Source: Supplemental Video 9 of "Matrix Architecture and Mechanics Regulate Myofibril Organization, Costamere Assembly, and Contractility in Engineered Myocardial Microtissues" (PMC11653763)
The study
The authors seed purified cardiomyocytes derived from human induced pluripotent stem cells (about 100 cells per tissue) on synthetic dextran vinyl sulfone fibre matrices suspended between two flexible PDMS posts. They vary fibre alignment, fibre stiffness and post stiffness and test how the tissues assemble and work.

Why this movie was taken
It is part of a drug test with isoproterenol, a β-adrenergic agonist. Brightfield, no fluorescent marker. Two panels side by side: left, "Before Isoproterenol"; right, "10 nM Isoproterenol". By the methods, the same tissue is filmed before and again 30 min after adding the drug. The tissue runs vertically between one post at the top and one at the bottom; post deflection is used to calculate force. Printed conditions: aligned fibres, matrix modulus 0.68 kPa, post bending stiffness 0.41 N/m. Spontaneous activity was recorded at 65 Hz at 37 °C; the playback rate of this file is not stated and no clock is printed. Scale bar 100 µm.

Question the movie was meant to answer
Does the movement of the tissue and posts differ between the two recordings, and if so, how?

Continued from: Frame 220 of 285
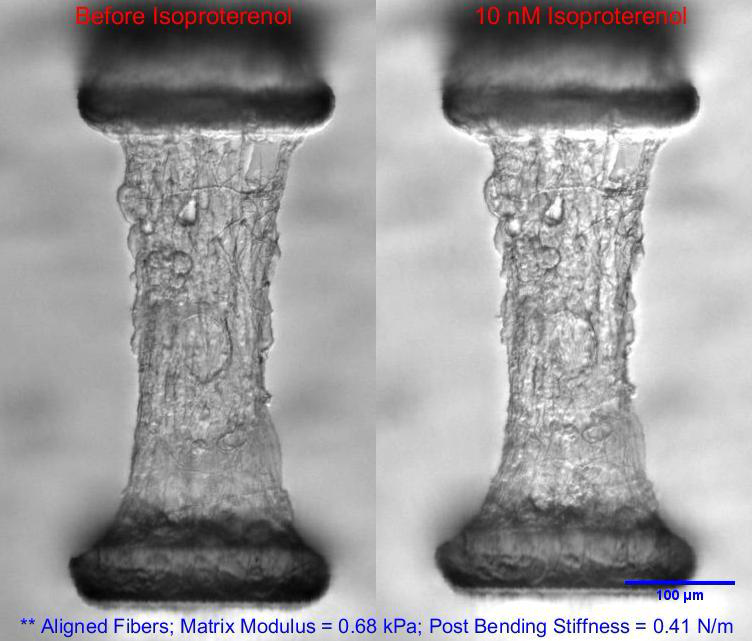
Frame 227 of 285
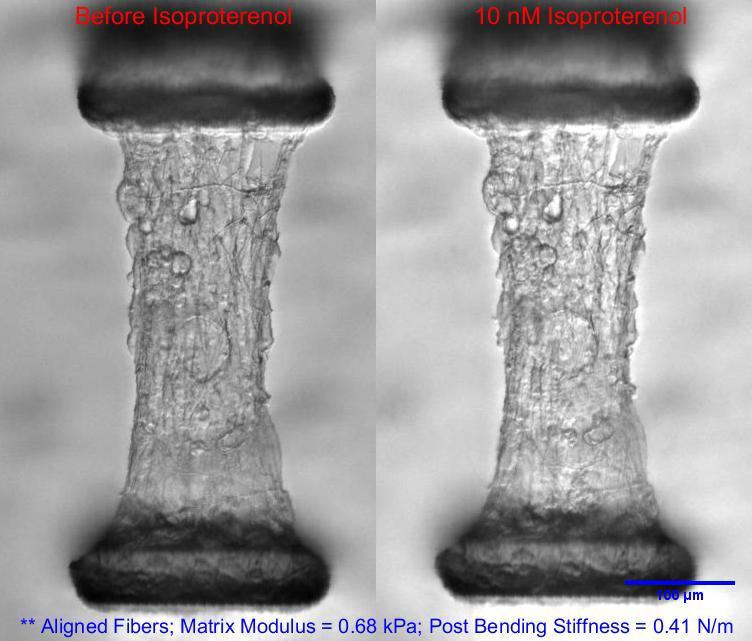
The isoproterenol-treated strip peaks and is well into relaxation, while the untreated strip reaches diastole. The treated cardiomyocytes reach full shortening about two frames in and stay close to it for about three frames. By the current frame the lower post has sprung out by roughly 7 µm and the upper post by 4.5 µm, the waist widens, and the droplet-shaped body and oval cell separate by nearly 3%. About a third of the shortening is still to be recovered. The untreated lower post moves out only a couple of micrometres more.

The treated strip's release again begins about 11 frames after onset, against 17 untreated, so the shorter contraction repeats. Either faster calcium clearance through PKA or a briefer action potential at the faster rate would shorten it.

The treated oval cell follows the post by only 2 to 3 µm, so much of the lengthening occurs in the lower flare, where relaxing cells and fibres probably share the recoil. The treated excursion nearly matches the untreated one, about 4 µN each at the lower post, which still gives no sign of added force.

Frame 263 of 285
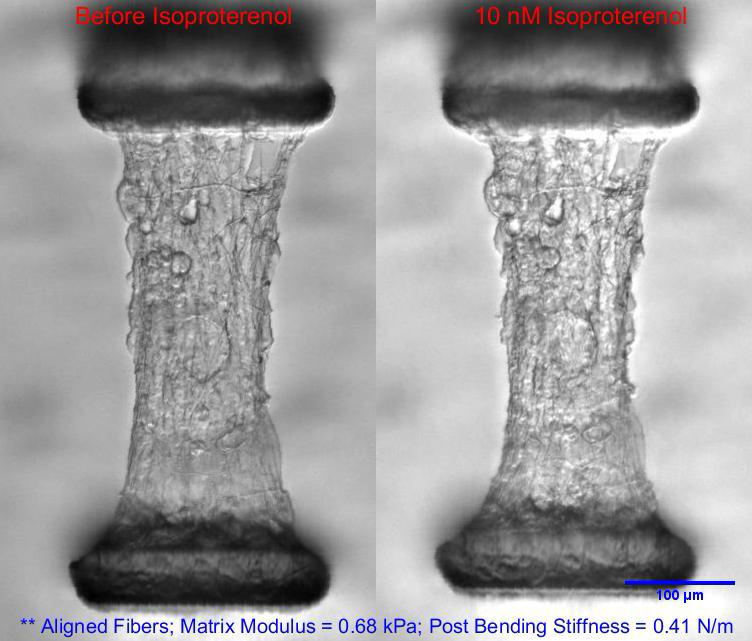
The isoproterenol-treated strip fires its sixth beat while the untreated strip is still in diastole. The treated cardiomyocytes finish relaxing in the first few frames and hold their length until about frame 257. By the current frame they have pulled the lower post in by roughly 10 µm and the upper post by 6 µm, and drawn the left edge inward by about 8 µm. This onset again falls about 43 frames after the last, while the untreated tissue has stayed extended throughout and, on its rhythm, is due within a few frames.

Of the 26 frames saved per cycle, about 17 come from the pause and nine from the contraction: the treated strip rests for about 26 frames, against about 43 untreated. The shorter pause fits β-receptor cAMP probably steepening diastolic depolarisation.

The oval cell rises 3 to 4 µm, so the lower flare again shortens most, roughly 6 to 8% in a full beat against about 4% in mid-strip. The upper post travels less than the lower although the same tension should reach both, so it is probably effectively stiffer. The excursion matches earlier beats, with no sign of added force.

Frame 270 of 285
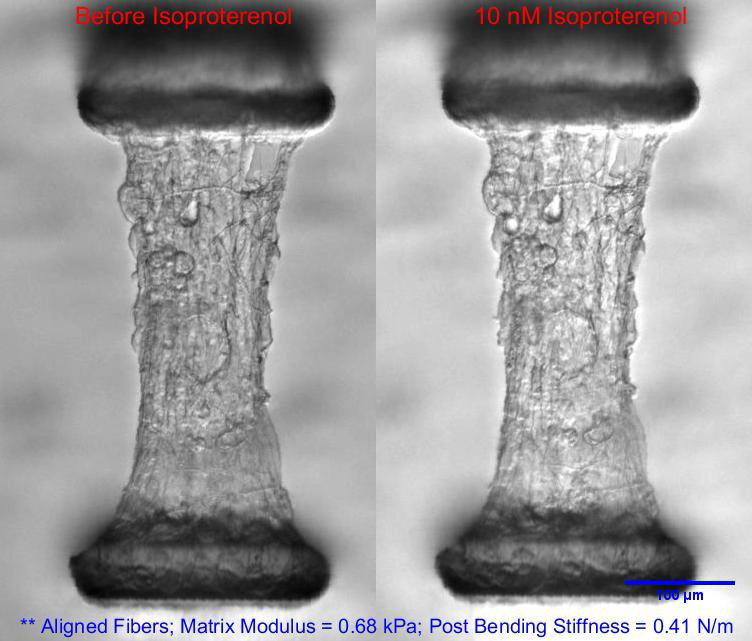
The untreated strip fires again on schedule just as the isoproterenol-treated strip lets go, so both rhythms still hold. The untreated cardiomyocytes rest until about frame 267. Over the last three frames the left edge draws in by more than 4 µm, the lower post by about 4 µm and the upper post by nearly 3 µm. This onset comes about 69 frames after the last, a second full interval of that length measured onset to onset since frame 128.

The treated strip peaks and stays near full shortening for about the first four frames, then its lower post springs out by roughly 7 µm, mostly in the last three frames. Release again begins about 11 frames after onset, so the briefer contraction is reproducible. PKA-aided calcium clearance or a rate-shortened action potential would each explain it.

The treated oval cell recedes by only 2 to 3 µm while the lower post goes much further, so the lower flare lengthens most. Because it also shortens most in systole, it is probably not a slack passive link: a passive link in series would stretch as tension rises. Its cells probably contract too, against little stiffness.

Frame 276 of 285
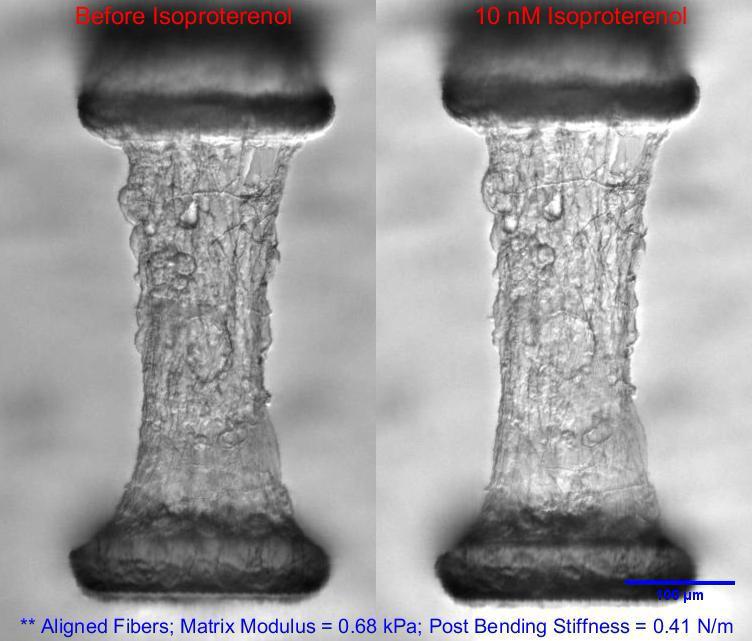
The untreated strip goes through the rapid part of its systole while the isoproterenol-treated strip finishes relaxing. Over these six frames the untreated cardiomyocytes pull the lower post in by roughly 5 µm and the upper post by 3.5 µm, and draw the left edge in by a couple more. The oval cell rises only about 1 µm as the lower post approaches, so the lower flare takes up most of the shortening here too. That makes the strong flare shortening a feature of the tissue in both conditions, rather than a local effect of the drug. Calcium is probably still high, with cross-bridges loading the posts and fibres.

The treated lower post moves out the last 3 to 4 µm as the waist widens, a slow tail after its fast release, probably residual calcium clearance plus viscous recoil.

The untreated strip is about nine frames past onset and at nearly nine-tenths of its usual shortening; a treated beat would be at its peak by now. Its two fully timed beats began to let go after about 17 frames, so this release would fall near the end of the clip. The excursion so far again shows no gain in force with drug.

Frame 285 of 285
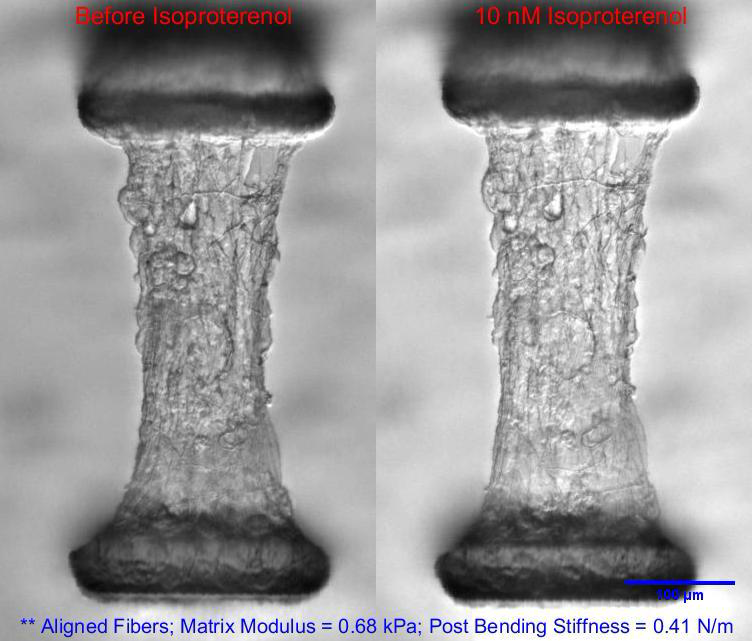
The untreated strip reaches its peak and starts to let go as the clip ends, while the isoproterenol-treated strip rests in diastole. The untreated lower post comes in another micrometre to a peak near frame 281, about 14 frames after onset. In the last two or three frames it springs back by more than 1 µm and the upper post follows, leaving over four-fifths of the shortening. The surface texture around the large rounded patch at mid-strip changes too, as its cells shift or tilt with the strip. Cytosolic calcium has probably begun to fall far enough for cross-bridges to yield to the bent posts and stretched fibres.

The release begins about 17 frames after onset, whereas treated beats let go after about 11. This is a third untreated beat with the same long contraction, although the clip ends before its recoil is complete.

Across the movie the treated tissue beats every 43 frames against 69, with briefer contractions, faster relaxation and similar post excursions. In this one tissue, this fits β-adrenergic pacing and faster recovery without added force, assuming equal playback speeds.

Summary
About a hundred seeded human cardiomyocytes form one beating strip on aligned fibres. Each spontaneous beat shortens the strip, narrows its waist and pulls both posts inward, the lower by about 10.5 µm and the upper by 6.5 to 7 µm. Recoil of the bent posts and stretched fibres then helps restore its length. Calcium presumably gates this cycle but is not imaged here.

Both recordings open in systole, peak by frame 6 and are mostly relaxed soon after frame 11. The untreated tissue then starts beats near frames 59, 128, 198 and 267. The treated tissue starts near 40, 83, 126, 170, 213 and 256. If file frames are the original 65 Hz frames, those intervals (69 and 43 frames) are about 1.07 s and 0.67 s, roughly 56 and 90 beats per minute. Time to peak is about 14 frames untreated and 9 treated, and release begins about 17 and 11 frames after onset. The clip ends with the untreated strip just starting to relax and the treated one in diastole. β-receptor cAMP and PKA, known to speed pacing and calcium reuptake, probably explain the change.

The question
Yes, in timing: the treated tissue beats 1.6 times as often, every 43 frames against 69. Each beat is shorter too, with half-height width of 10 frames against 16.5. Peak speeds are about 30% higher, both shortening and relaxing. The movie shows this clearly if both panels play at equal speed. Frames 44–60 contain an extra treated beat; 130, 172, 201, 216, 263 and 270 establish the intervals; 140, 149, 220 and 227 show earlier release.

Not in size: the posts close by 17.2 µm treated and 17.5 µm untreated, about 3.5 µN averaged over both posts at 0.41 N/m. Diastolic post spacing agrees within about 1 µm between recordings, so resting tension shows no rise either. In other human iPSC microtissues, 10 nM isoproterenol also raised rate and shortened both phases without changing amplitude (PMC7290967). One tissue, without a vehicle or time control, cannot prove that the drug caused the difference.

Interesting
1. Contraction duration shortens nearly in proportion to the cycle, remaining just under a quarter of it at half height. Relaxation speeds less than proportionally (about 7 to 5 frames). Rate alone might shorten the beat, without a separate PKA effect. Confidence is high in the pattern, low in the cause. Pace both conditions electrically at one rate while imaging calcium and voltage; add ivabradine to test HCN involvement.

2. One free edge draws inward by 6–8 µm along the waist while the opposite edge, carrying long straight bundles, moves 0–3 µm (frames 1 and 123), in both conditions. The stiffer side may bear more tension, or the strip may twist out of plane. Confidence is moderate. Volumetric imaging of sarcomeres and fibres with strain mapping would distinguish these.

3. The lower flare shortens by 6–8% in systole, about twice the mid-strip, in both conditions. A passive link would lengthen as tension rose, so its cells probably contract, although tilt of the bending post could exaggerate this. At onset edge and posts start together, but the edge is about 70% through its travel when the lower post is 40–45% through (frames 172, 201, 270). Confidence is moderate. Sarcomere-reporter imaging, nuclear staining of the flare and side views of the posts would test this.

